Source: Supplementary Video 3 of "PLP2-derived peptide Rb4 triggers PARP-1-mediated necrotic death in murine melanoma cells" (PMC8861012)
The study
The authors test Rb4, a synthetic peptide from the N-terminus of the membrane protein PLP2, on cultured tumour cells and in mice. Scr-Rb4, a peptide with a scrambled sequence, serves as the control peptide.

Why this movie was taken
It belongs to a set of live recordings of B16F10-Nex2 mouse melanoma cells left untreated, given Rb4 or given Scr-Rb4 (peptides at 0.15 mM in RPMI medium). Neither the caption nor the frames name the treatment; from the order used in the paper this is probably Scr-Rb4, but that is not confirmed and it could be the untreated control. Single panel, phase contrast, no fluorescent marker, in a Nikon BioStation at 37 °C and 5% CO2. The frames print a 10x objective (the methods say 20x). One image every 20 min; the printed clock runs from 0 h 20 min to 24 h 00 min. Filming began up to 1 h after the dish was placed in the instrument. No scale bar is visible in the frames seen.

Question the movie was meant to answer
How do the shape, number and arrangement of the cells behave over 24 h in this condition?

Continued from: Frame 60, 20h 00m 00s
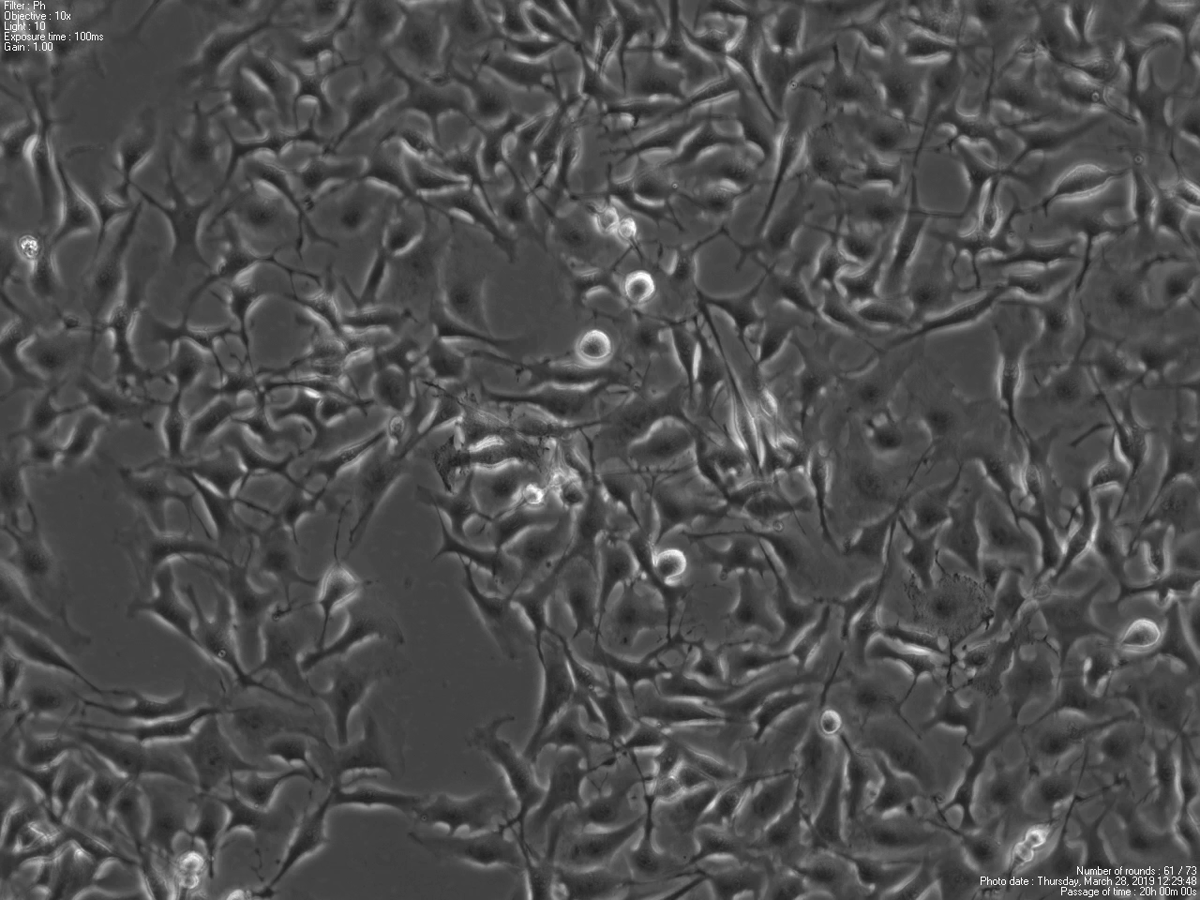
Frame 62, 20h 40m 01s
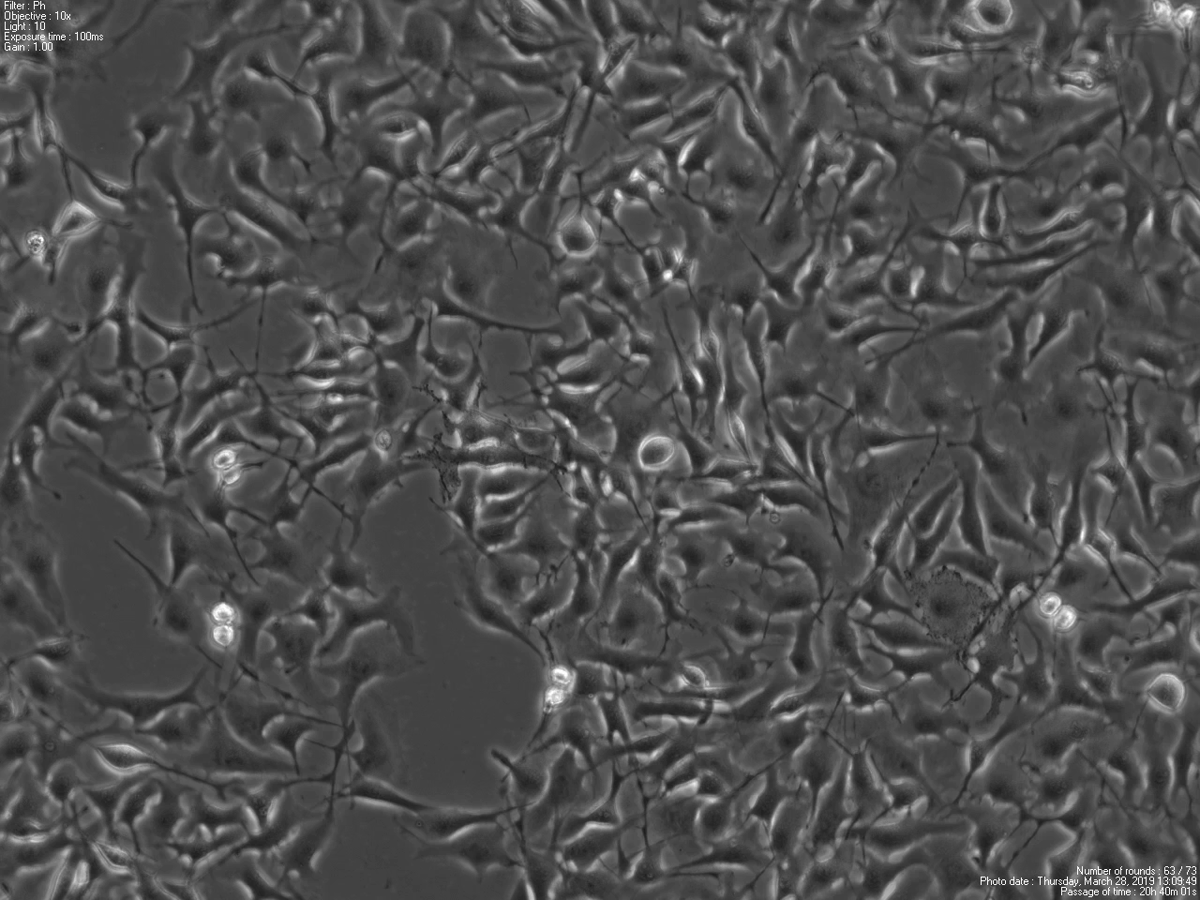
The melanoma cells are still dividing throughout the network, and the possible deaths in my last note now look mostly like divisions. The lumpy bodies in the central cluster had given way to low cells by 20 h 20 min, which favours a blebbing division. Similar lumpy bodies among the aligned spindles to its right came and went within single images. The small smooth sphere also disappeared; respreading is likely, but detachment cannot be excluded.

One sequence is complete: a lens-shaped spindle at upper right became paired bodies by 20 h 20 min and low cells by 20 h 40 min. The spheres above the cluster also flattened within one image. A slender cell bordering the bare gap became a doublet in under 20 minutes, so even elongated edge cells probably dismantle adhesions, round and cleave quickly.

New doublets left of the gap and at right, and spheres around the cluster, await an outcome. The dead sphere, speckled cell and most of the gap persist.

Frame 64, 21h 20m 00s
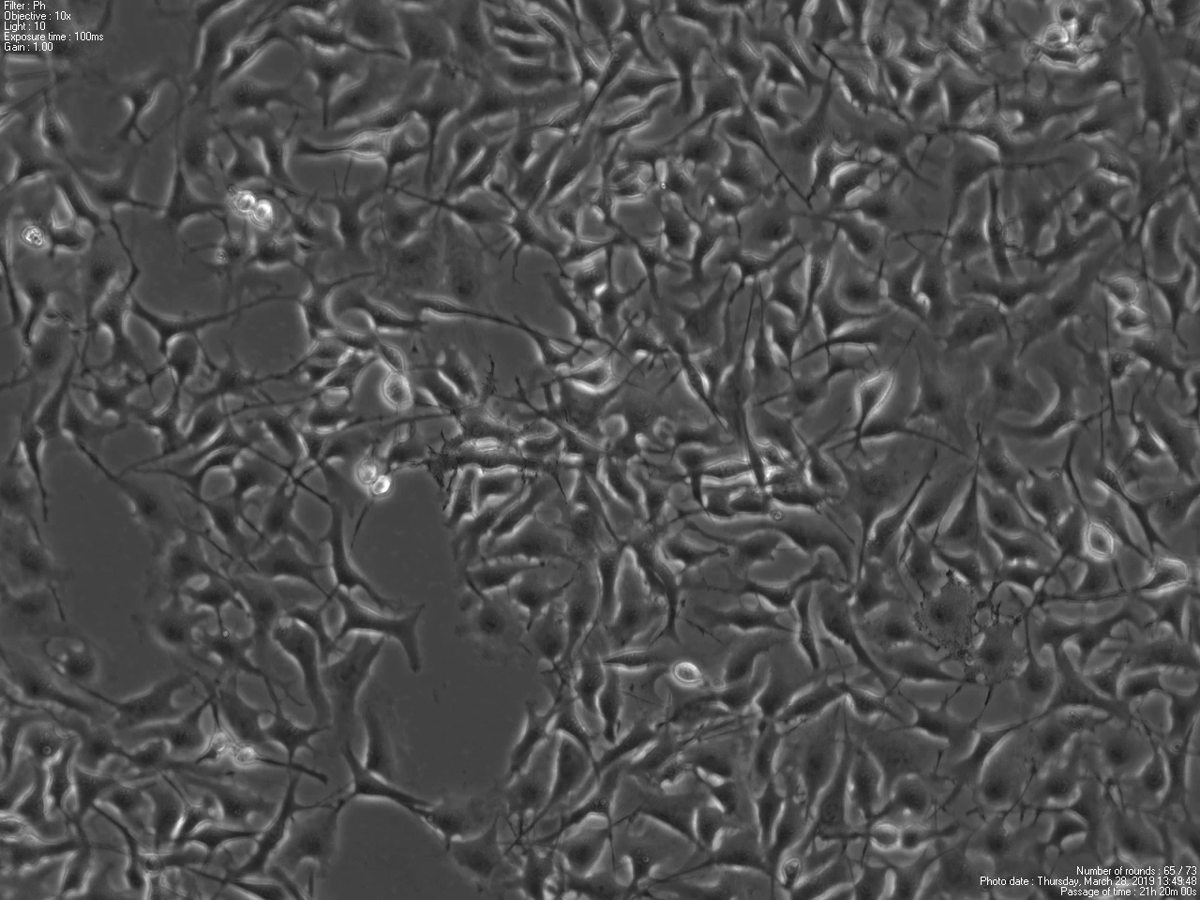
The melanoma cells are still moving through mitosis on the same fast schedule, now with several complete shape sequences. The cell beside the dead sphere was a refractile teardrop at 20 h 40 min, a doublet at 21 h and low cells by 21 h 20 min; the sphere above the central cluster followed the same course. All three bright doublets bordering or left of the bare gap, and the one beside the speckled cell, had flattened by 21 h. A cell at the gap's upper tip rounded into a lens by 21 h and is now a doublet, with a thin strand still reaching toward the substrate, probably a retraction fibre.

At the gap's left edge, a cell has drawn its broad, thin lamella into a thick, forked front, while a flat cell spreads in from the opposite side. Protrusion and retraction therefore probably nearly balance, which could explain why the gap closes so slowly despite division. Lumpy bodies at lower left and upper right, and an oval below the cluster, await an outcome.

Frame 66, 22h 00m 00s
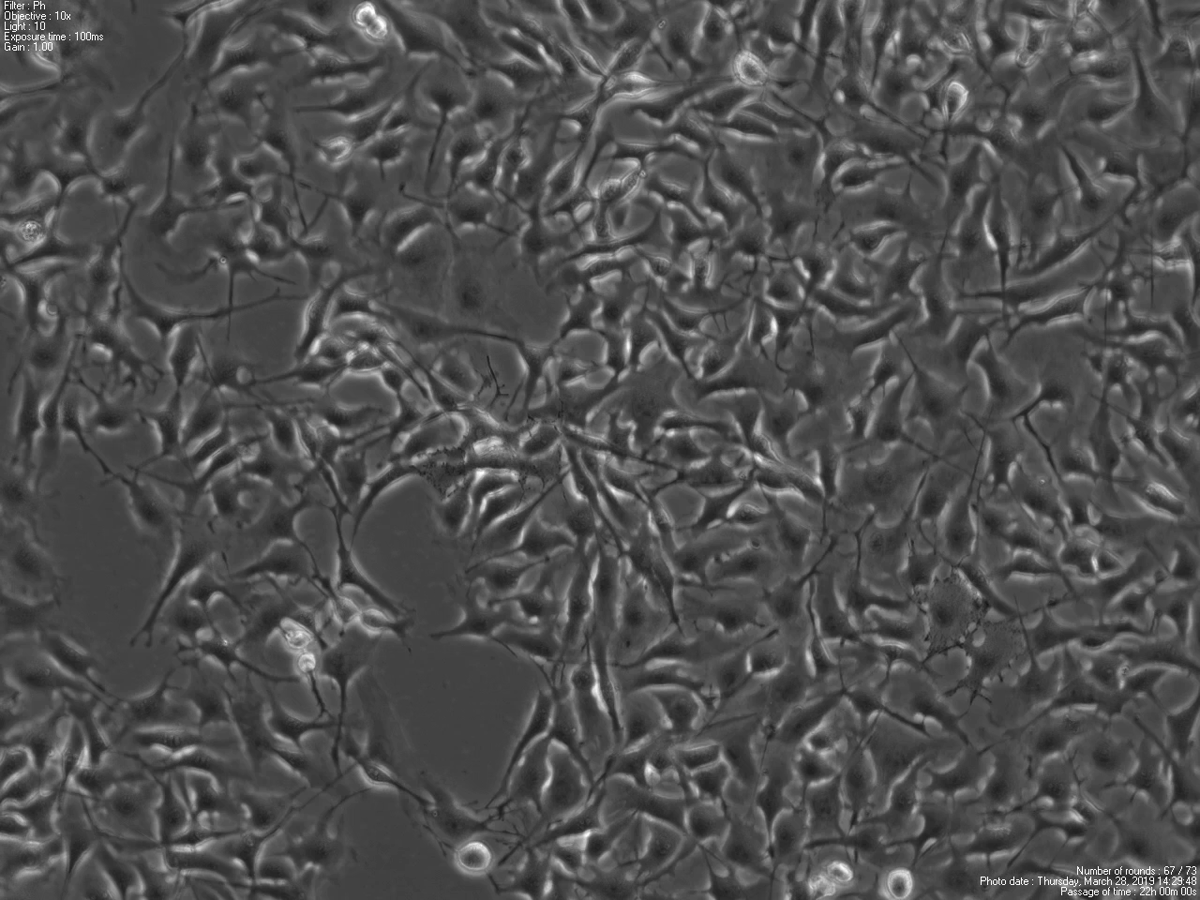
The melanoma cells are now dividing the largest bare gap in two, while mitosis continues around it. The forked cell on the gap's left drew to a point by 21 h 40 min, and by 22 h a flat cell from the opposite bank had sent a tapered process to meet or nearly meet it. Local protrusion has therefore outrun retraction here, which qualifies my earlier idea that the two nearly balance. Whether a stable contact has formed cannot be judged.

The doublet at the gap's upper tip and the oval below the cluster had given way to low cells by 21 h 40 min, as had the lower left lumpy bodies. At right, a teardrop and a lens-shaped cell had each become paired bodies by then and flattened by 22 h, so cleavage and respreading remain quick.

A doublet left of the gap and two spheres at the bottom await an outcome. The dead sphere, now granular, and the speckled cell persist.

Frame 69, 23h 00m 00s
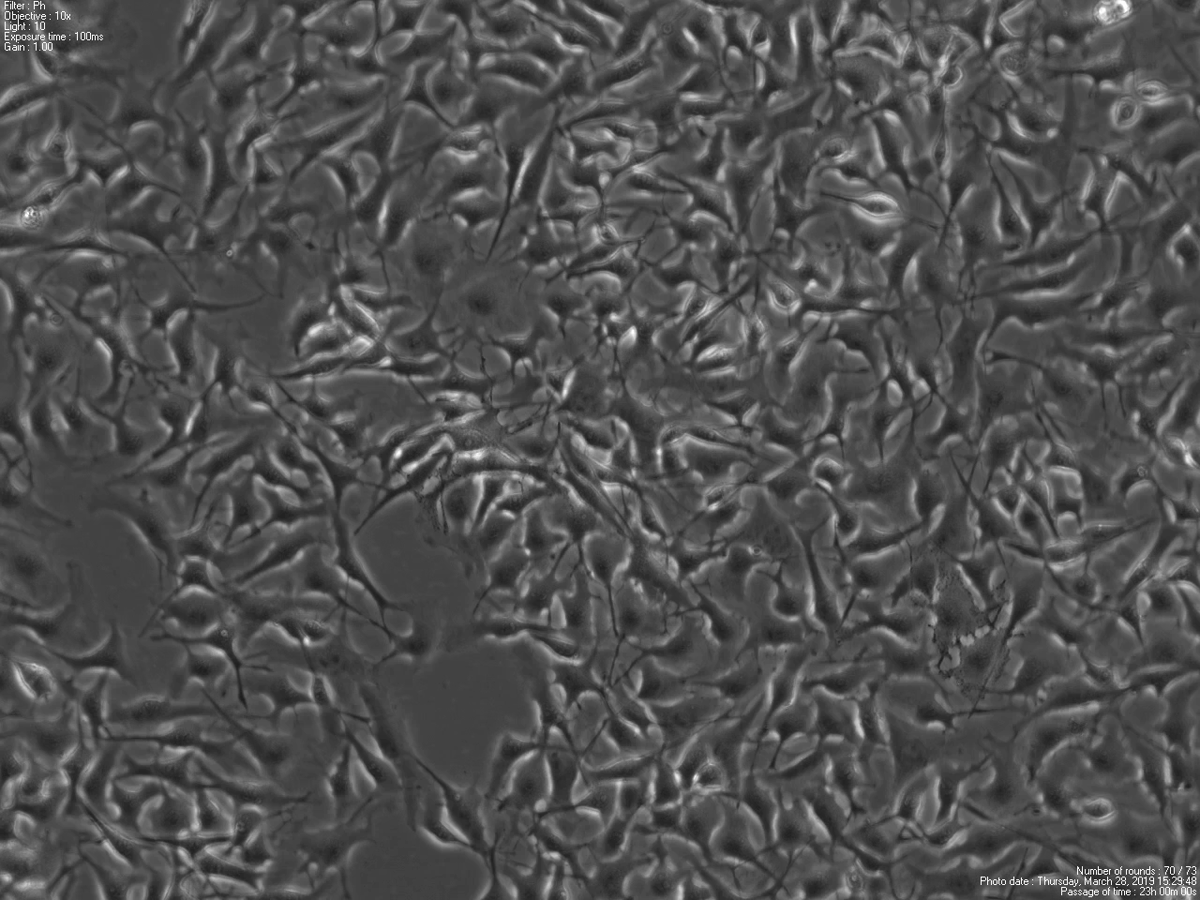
The melanoma cells are bridging the bare gap again while neighbours still divide. The first contact did not hold: by 22 h 20 min the right-hand process had pulled back, but cells from both banks spread again, and by 23 h a broad, thin lamella joins the sides. Protrusion therefore seems to win by repeated attempts, perhaps with new adhesions stabilising the later one. The far-left bare area is also narrowing as flat cells spread in.

A sphere at the top became a separated doublet by 22 h 20 min and low cells by 22 h 40 min. The pending doublet left of the gap and the bottom spheres gave way within one image, as did a new sphere and doublet at right. A bright doublet near the top appears in three successive images, each time a little farther along; if it is one pair, it is slow to respread and perhaps loosely attached. Fewer bright spheres remain at 23 h, which could be chance with staggered divisions; a lens-shaped spindle and a top-right doublet suggest mitosis continues.

The two speckled sister cells at right now have a row of small openings along their shared border, so their contact may be loosening or their edges retracting. The granular dead body persists, with no clear new death.

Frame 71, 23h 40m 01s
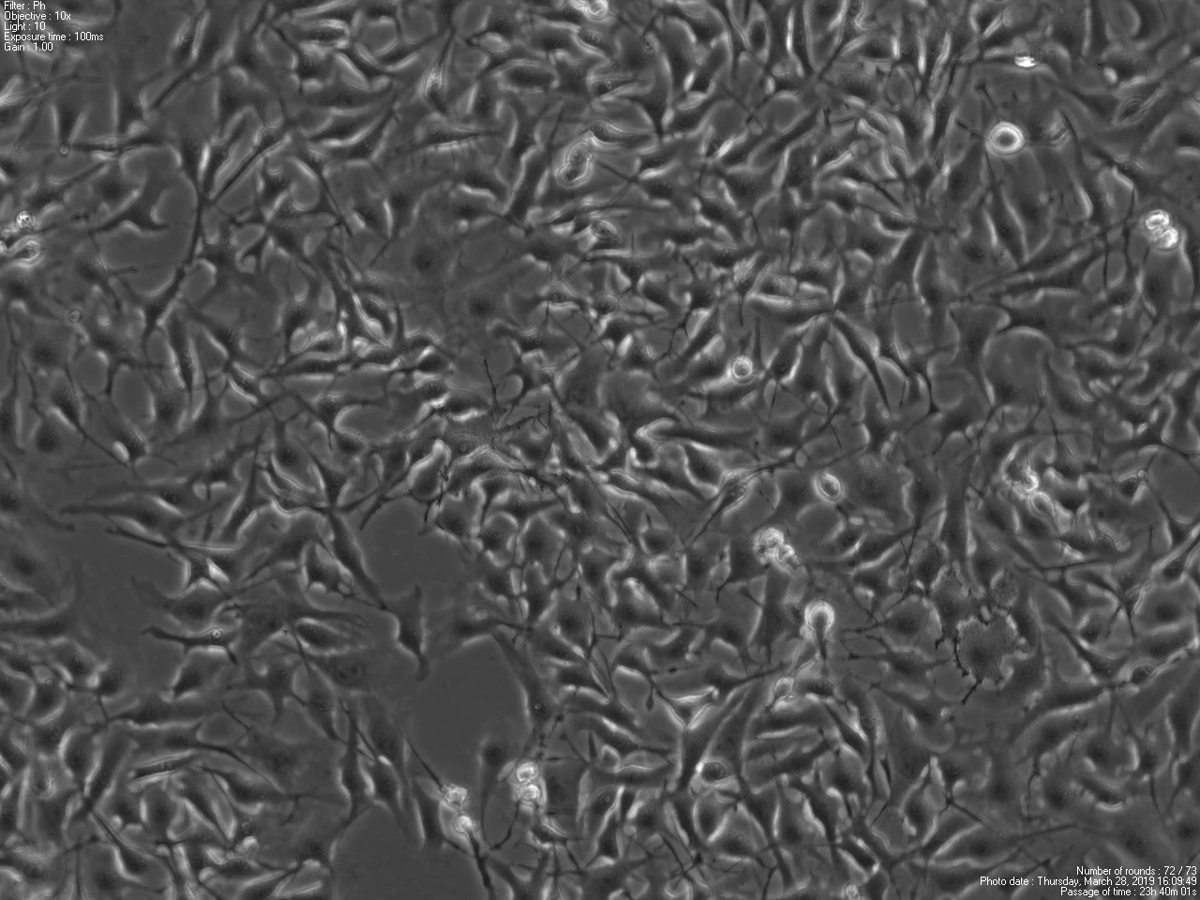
The melanoma cells are still entering and completing mitosis, so the scarcity of bright spheres at 23 h was probably chance in an unsynchronised culture. The lens-shaped spindle at upper right stretched into paired bodies by 23 h 20 min and low cells by 23 h 40 min, while the top-right doublet flattened within one image. Two refractile cells at the bare gap's lower end became doublets over the last image. Near the right edge, a sphere gave way to low, paired bodies, probably daughters respreading.

The two speckled sisters have parted further along their border: the lower one has gathered into a smaller, scalloped outline and the upper one has narrowed, but both stay attached. Loss of contact between them, crowding, early mitotic retraction or injury could each explain this.

At the gap, the left-bank cell has narrowed into a spindle, leaving little more than a faint lamella across, so the bridge is again weak. Two small round cells near the centre-right have persisted for at least two images, so slow mitosis or death remains open. The granular dead body persists.

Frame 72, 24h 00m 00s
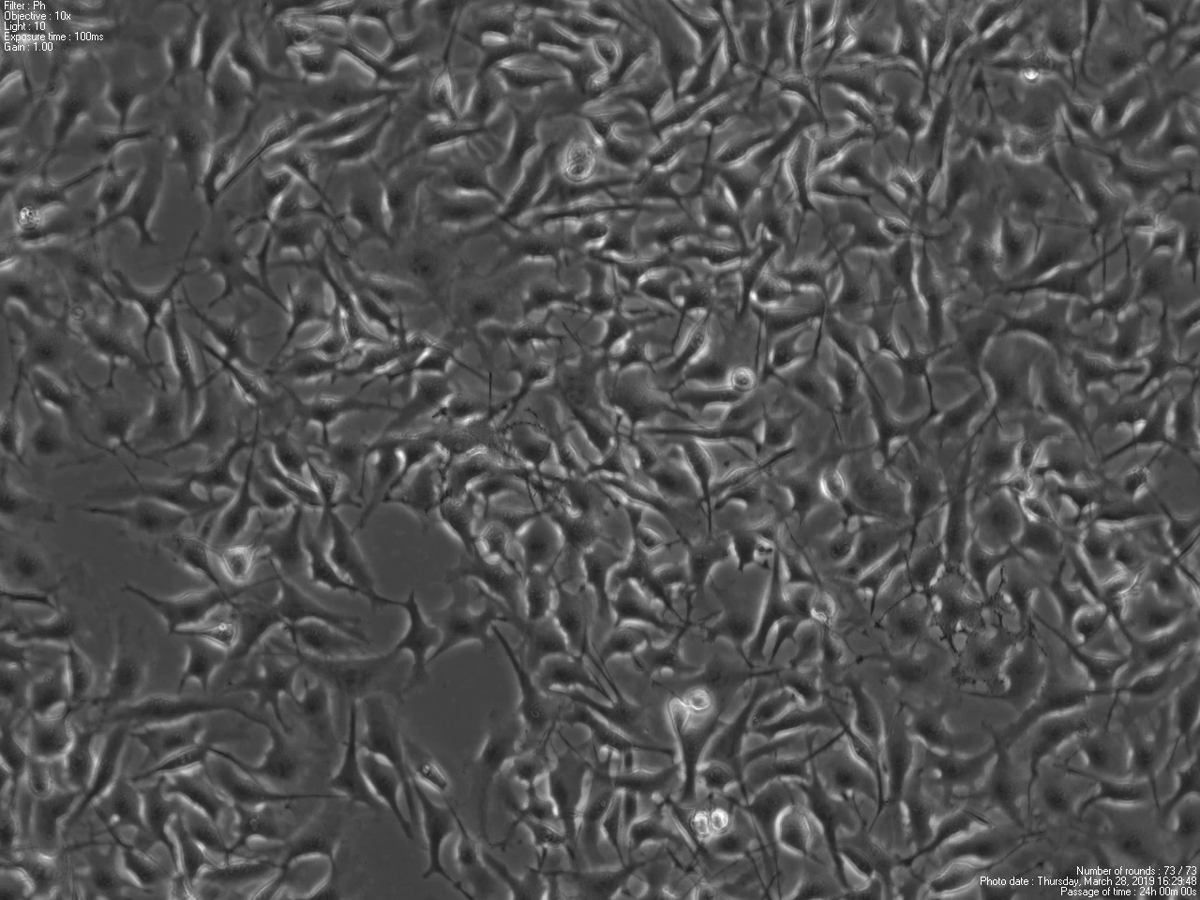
The melanoma cells end the recording still dividing, now as a nearly continuous, crowded layer with a few bare patches, roughly a twentieth of the field. Both doublets at the gap's lower end gave way to low cells within this image, as did the doublets at right and centre and the large sphere at upper right. A new doublet near the bottom and a sphere touching a bent cell have no visible outcome.

Of the two small round cells, one has dimmed and broadened, suggesting respreading. The other remains round, so delay or death stays possible, as it does for a lumpy, granular cell in the upper centre. The two speckled sisters are still attached, with beaded margins and small openings between them, and neither has rounded, so this movie cannot say whether they are retracting, injured or simply being squeezed. Stellate cells from both banks again meet or nearly meet across the gap, which supports repeated protrusion.

Over 24 h, adhesion, motility and proliferation were maintained with few probable deaths. That fits a control condition, but this movie alone cannot identify the treatment.

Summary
B16F10-Nex2 melanoma cells build a crowded layer by balancing adhesion, migration and division. At 20 min they are scattered single cells and small clusters on mostly bare substrate. By 3 h 20 min many had become spindle-shaped or stellate, and rounded cells were already dividing. Divisions continued, unsynchronised, until the end: a cell rounded, cleaved and respread, usually within 20–60 min. Mitotic rounding generally needs disassembly of integrin adhesions [PMC9106588] and cortical myosin tension; these molecules were not imaged. Islands merged from about 9 h 20 min; a first link between the two halves of the network broke by 9 h 40 min and was re-established by about 12 h 20 min. Even very flat cells divided: a granular one at lower right rounded at 13 h and left two granular daughters by 13 h 20 min, and two at the central cluster contracted at about 14 h 20 min, one giving granular daughters and one a clear doublet. From 21 h 20 min cells repeatedly reached into the largest gap, pulled back and tried again, narrowing but not closing it. At 24 h the layer is nearly continuous. One cell blebbed at about 5 h 20 min, shrank, probably died, and persisted as a granular body.

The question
The cells stayed adherent and changed from broad, mixed shapes to mainly slender or stellate ones, then became shorter where crowded. Their number rose roughly three- to fourfold by a rough count, and bare substrate fell from about a third of the field at 11 h 20 min to about a twentieth at 24 h. Scattered islands became a branching network, then a nearly continuous layer. The frames at 20 min, 13 h 20 min, 17 h 20 min and 24 h show this; division sequences around 14 h 20 min and 21 h 20 min show that growth came at least partly from mitosis. The companion recordings help: in Supplementary Video 1 cells elongate and fill the field in the same way, whereas in Supplementary Video 2 they progressively round into refractile single cells and clumps and never cover the dish. This movie clearly groups with Video 1. The movie clearly answers the descriptive question for this field, with no obvious toxicity. It answers the treatment question only partly, because none of the recordings names its treatment and there are no replicates.

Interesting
Some very flat cells are granular, with speckled or ragged margins. Two of them divided, at 13 h and 14 h 40 min, and all four daughters looked granular, so the trait passes through mitosis; the right-hand pair then stayed flat without dividing for 11 h. Division argues against the mothers being senescent or dying; polyploidy, pigment or membrane ruffling remain possible. Similar ragged cells occur in Video 1, so they are not special to this condition. Their shape and descent are clear, their identity is not. DNA content, actin staining, brightfield melanin imaging and lineage tracking would separate these.

Several cells divided along their former long axis, tethered at both poles (14 h 20 min, 15 h 40 min). In other cells retraction fibres guide spindle positioning and keep a memory of interphase shape [PMC7614879]. I am fairly confident of the geometry in these cells, less of the cause. Fast imaging of labelled actin and tubulin on micropatterns, with laser cutting of fibres, would test it.

Five cells left of the central cluster were dividing together at 19 h, within a rise of rounded cells across the field. Sister lineages may stay in phase, but chance is equally possible; confidence is low. Lineage tracking with a FUCCI reporter, compared with randomised mitosis positions and times, would decide.

